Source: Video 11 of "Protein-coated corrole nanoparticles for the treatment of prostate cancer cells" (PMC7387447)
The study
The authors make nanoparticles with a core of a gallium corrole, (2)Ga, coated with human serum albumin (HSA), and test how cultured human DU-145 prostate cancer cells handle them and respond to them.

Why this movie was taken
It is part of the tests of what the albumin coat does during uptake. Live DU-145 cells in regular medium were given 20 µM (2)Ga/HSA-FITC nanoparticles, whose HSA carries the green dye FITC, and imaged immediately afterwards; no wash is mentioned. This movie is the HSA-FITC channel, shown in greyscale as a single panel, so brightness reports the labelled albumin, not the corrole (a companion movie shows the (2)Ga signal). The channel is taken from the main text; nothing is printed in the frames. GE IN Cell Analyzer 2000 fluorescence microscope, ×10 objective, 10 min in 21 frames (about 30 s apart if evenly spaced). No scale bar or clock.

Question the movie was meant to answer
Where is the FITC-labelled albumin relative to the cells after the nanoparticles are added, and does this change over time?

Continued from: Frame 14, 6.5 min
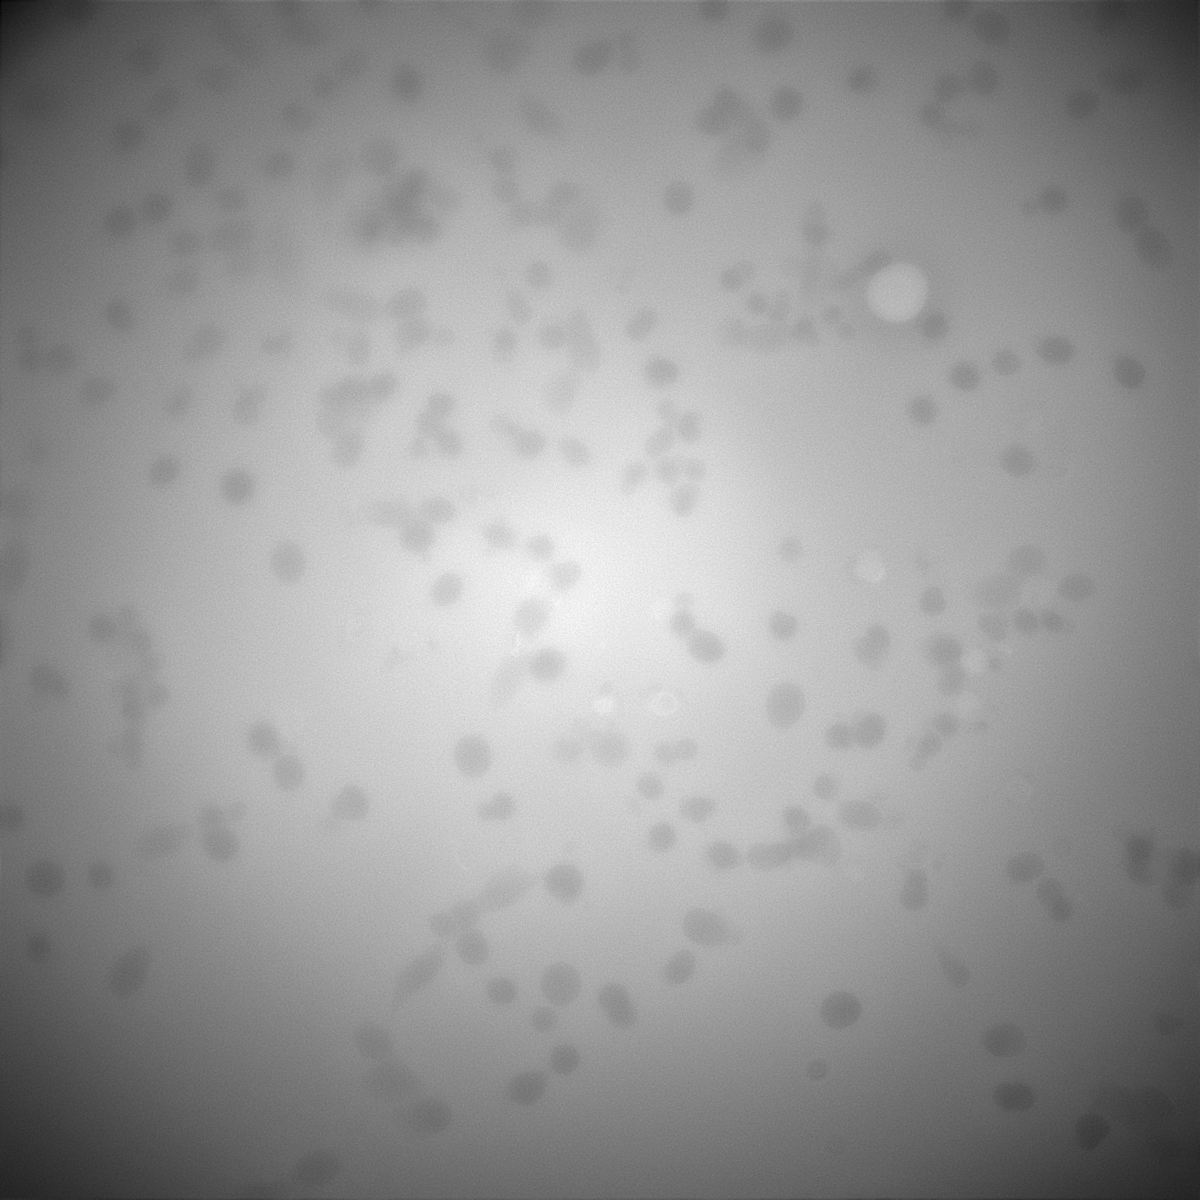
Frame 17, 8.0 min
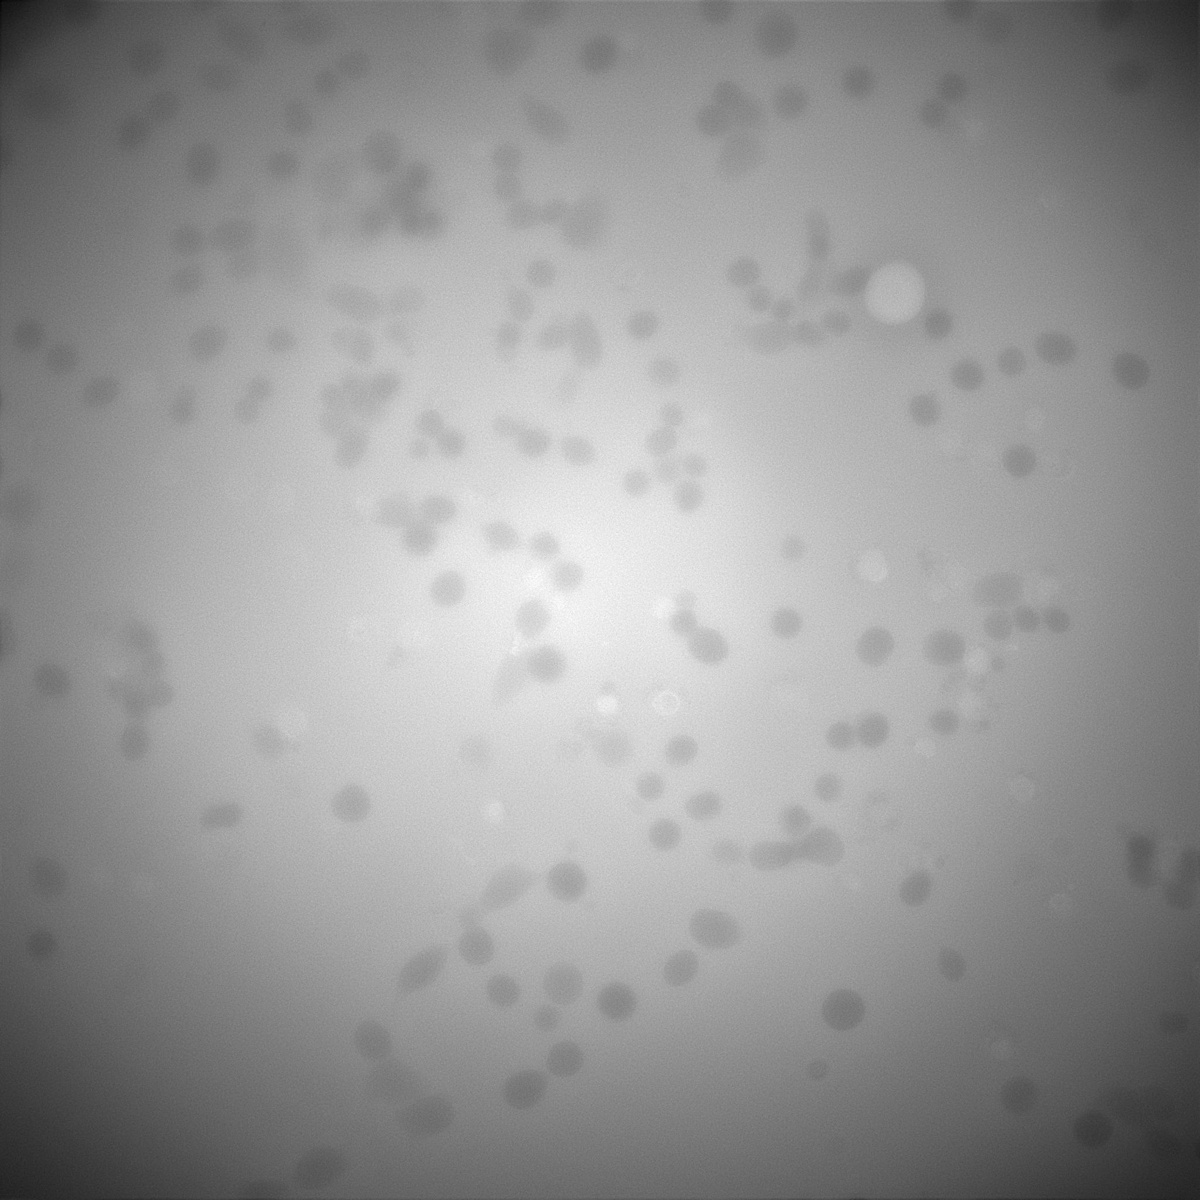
DU-145 cells are losing their barrier to the albumin faster now, and those still intact keep swelling, by about another 11% in outline over this interval. Left of centre, two dark rounded cells nearly vanish between 6.5 and 7.0 min; both had enlarged and darkened first. The members of a nearby pair fail about 30 s apart, and a large round cell below the centre fades over about a minute. One small cell below the centre goes from dark to almost invisible by 7.0 min, then bright by 7.5 min in the same place; another, right of centre, ends as a faint bright patch. Because remains stay where the cells were, detachment cannot explain these cases.

The order suggests osmotic swelling that ends in rupture: the membrane opens, albumin equalizes with the medium, then the protein probably accumulates on exposed intracellular proteins. Neighbours failing at different times implies each cell reaches its own limit. Many cells still exclude the albumin and show no resolvable puncta, so the visible entry looks like a consequence of injury, with the cause still open.

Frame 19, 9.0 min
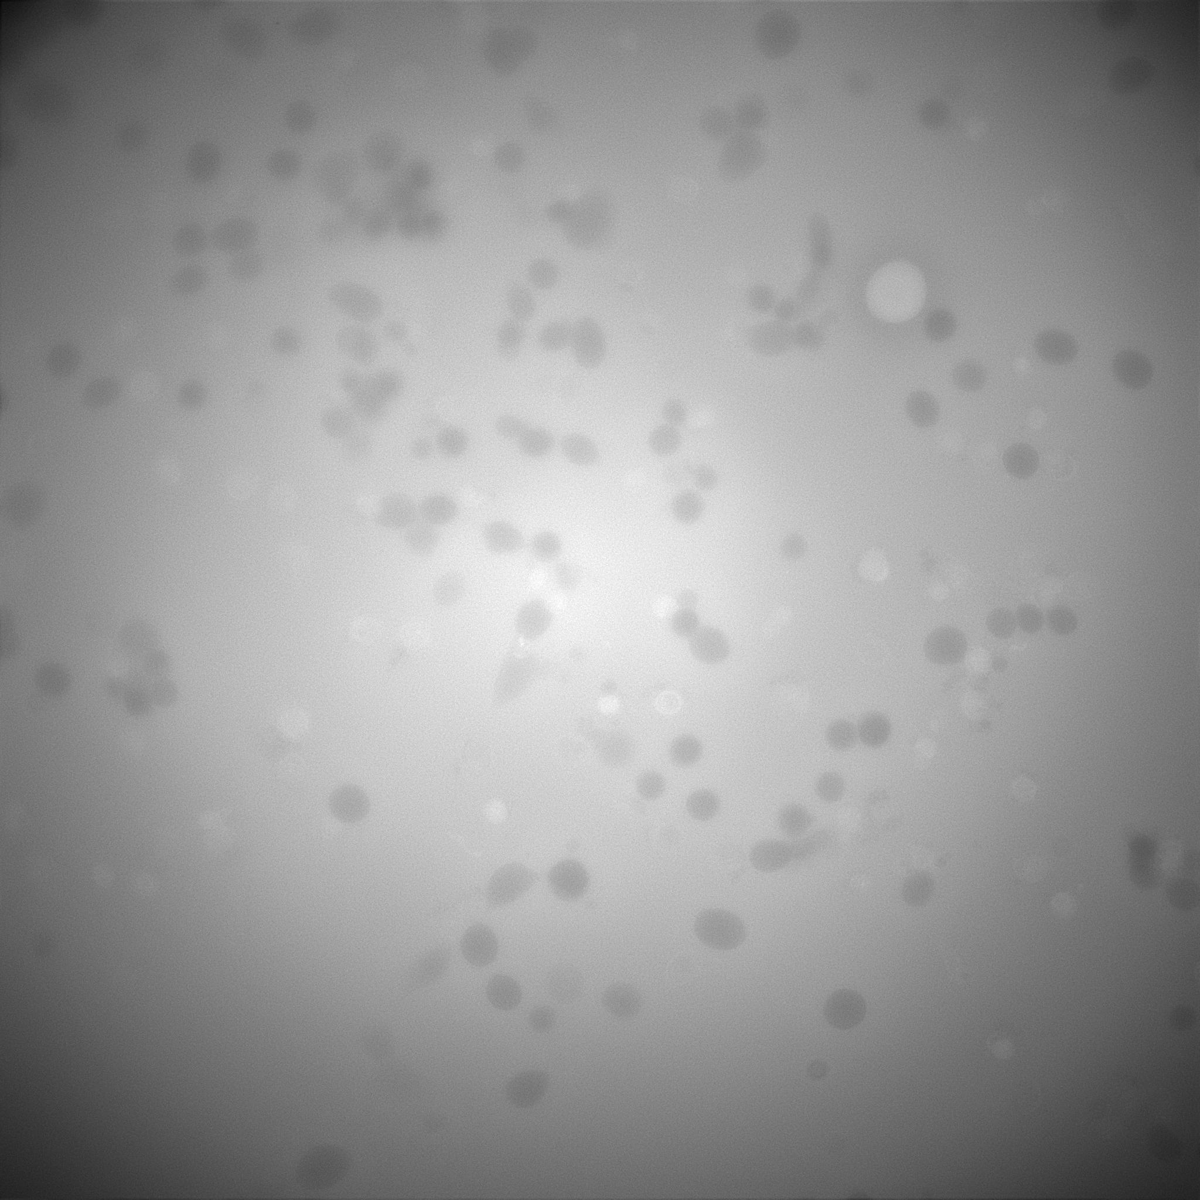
The DU-145 cells are now losing their albumin barrier across the whole field, with many rounded cells failing within this minute. The speed varies. One cell above the centre and two right of centre are still dark at 8.5 min but no longer dark by 9.0 min, whereas one left of centre pales stepwise and keeps a faint shadow. Serum albumin is too large for small ion-permeable pores, so abrupt equalization suggests gross rupture; slower fading may reflect smaller tears limiting entry.

The sequence of flooding and then retention repeats: an elongated pair at lower left and a small cell above the centre vanish by 8.5 min, then turn faintly brighter than the medium in place by 9.0 min. This strengthens the idea that albumin binds exposed cell contents.

Neighbours failing at different times fits accumulating damage reaching individual thresholds, but corrole toxicity and light-driven injury remain unseparated. Surviving cells, including much of the upper-left clump, still exclude albumin without resolvable puncta.

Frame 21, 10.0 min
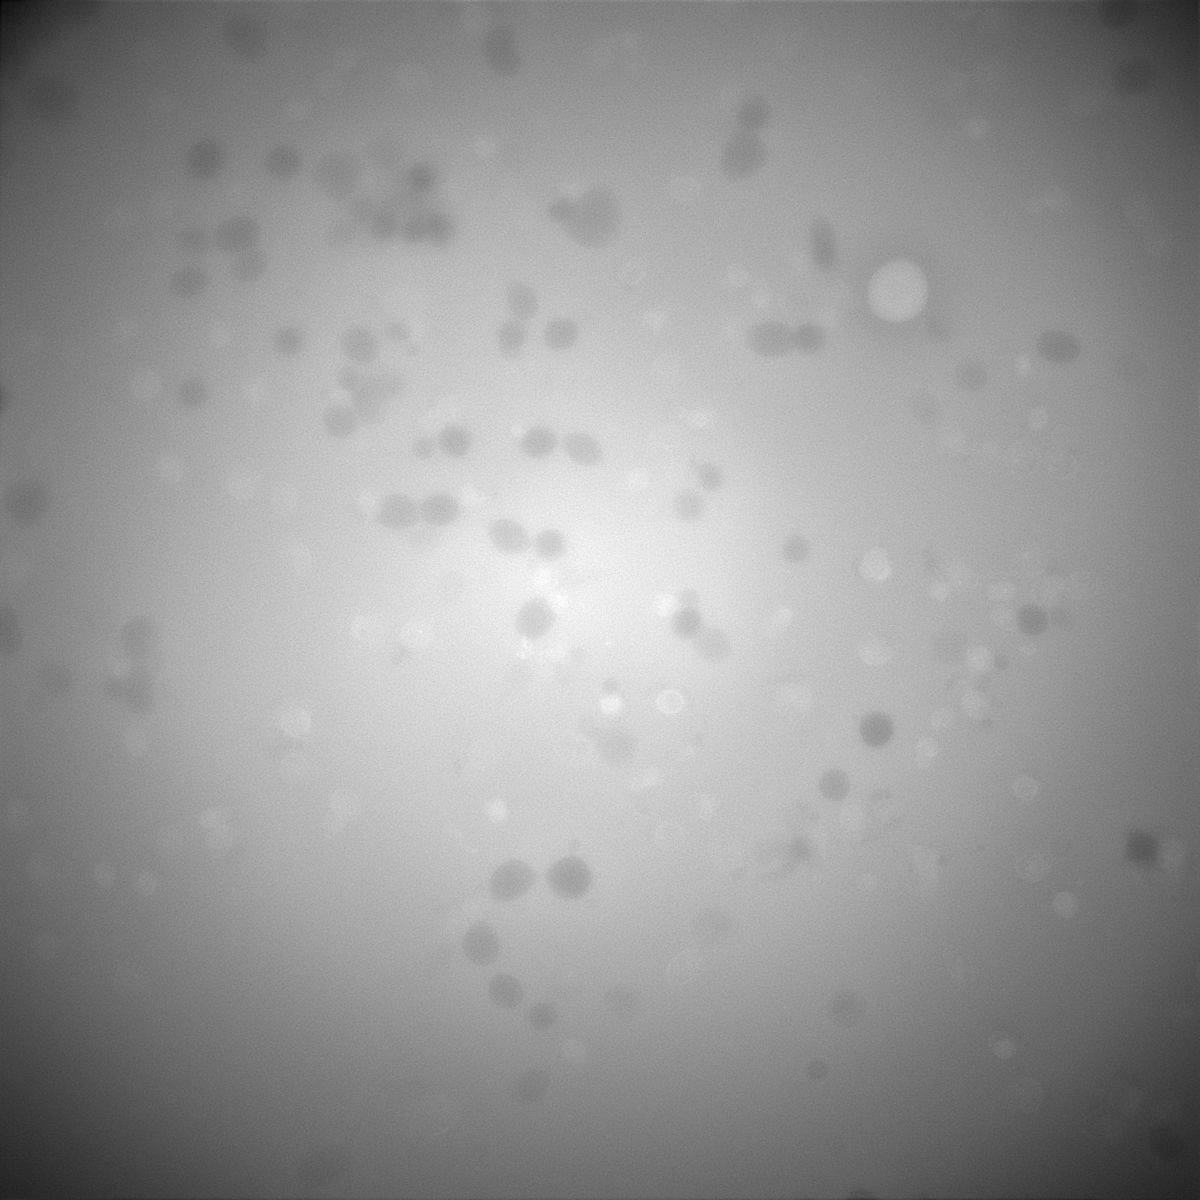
The DU-145 cells keep failing in large numbers, and flooding with albumin can now be followed by retention within a single 30 s step. Of three small cells just below the centre, one turns from dark to faintly bright by 9.5 min; the other two still exclude albumin then, but are pale bright patches by 10.0 min. Binding to exposed contents is therefore probably fast once the membrane opens. Two larger cells in the lower field instead pale in steps and keep faint shadows, as expected if smaller tears or larger volume slow filling.

Timing remains individual: in the short row at right, the outer two cells fail one after the other while the middle one still excludes albumin. The spread cell below the centre also vanishes after 9.5 min, so failure is not confined to rounded cells.

Survivors, including a lower pair and much of the upper-left clump, stay dark without resolvable puncta. Over ten minutes, visible albumin entry tracks membrane failure; small-scale endocytosis, corrole entry and the cause of injury remain unresolved here.

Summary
DU-145 cells were bathed in FITC-albumin, the nanoparticle coat. Intact membranes exclude this protein, so living cells appear as dark shapes in a fluorescent medium. From about 1.5 to 6 min, spread cells retracted and rounded while still excluding albumin, probably through contraction and weakening adhesion. From about 3.5 min, round cells that still excluded it also enlarged and darkened, which suggests swelling. The first candidate barrier failures came at about 3.5 min, and by 5.0 min a few cells had become pale, rimmed or brighter than the medium. Of about 197 cells followed, roughly 12 had failed by 5.0 min, 66 by 8.0 min and 144 by 10.0 min, most losing their contrast within about a minute. Many failed cells first matched the medium and then became brighter in place, which suggests that albumin floods in through ruptured membranes and then binds exposed contents. Neighbours failed at different times, consistent with individual damage thresholds. About a quarter, including a lower pair and much of the upper-left clump, still excluded albumin at 10.0 min. The trigger for the injury remains unknown.

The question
The movie answers this largely. At 0.0 and 2.0 min, nearly all visible albumin is outside the cells, apart from strands on one cell and a small patch on another. Its location does change: a few cells admit or retain it by 5.0 min, more by 8.0 min, and most by 10.0 min, each apparently after losing its barrier. Cells that remain dark show no resolvable puncta or filling, so bulk entry tracks injury rather than visible uptake by intact cells. Low magnification and glare from unwashed medium could hide endocytosis or thin surface binding. In the companion corrole movie of this field, nearly all cells still excluding albumin at 5.0 min are already brighter than the medium, so corrole signal associates with cells before bulk albumin enters. That fits corrole leaving most of its coat outside, though FITC cannot show whether individual particles stay whole.

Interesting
1. Intact cells swell before failing. Round cells that keep excluding albumin gain about 25% in outline between 3.5 and 6.5 min and about 40% by 8.0 min, with no sharpening of their edges, whereas rounding alone should shrink the outline. In other systems, this volume gain leads to blebbing and membrane rupture (PMC3513597). Confidence is moderate to high for enlargement and moderate for an osmotic cause. Confocal volume measurements with an osmotic protectant would test it.

2. Failed cells hold more albumin signal than the medium: most of those that failed by 8.0 min are brighter than it at 10.0 min. A confocal companion movie of another field also shows dark cells turning brighter than the medium, some with a compact bright core that may be the nucleus, so lensing is unlikely to be the whole explanation. Confidence is moderate to high. A membrane-impermeant DNA dye, an inert labelled dextran and a wash would test rupture, binding and retention.

3. Position under the light does not predict death. Roughly 10 of 30 cells near the brightly lit centre still exclude albumin at 10.0 min, against 9 of 45 at the edges. If illumination was strongest at the centre, dose of light alone does not explain who dies. Rapid membrane damage by illuminated photosensitizers is known within minutes (PMC2939899), so light remains a candidate trigger. Confidence is low. Controls without corrole, with albumin alone, and with corrole left in the dark until one final image would separate the causes.

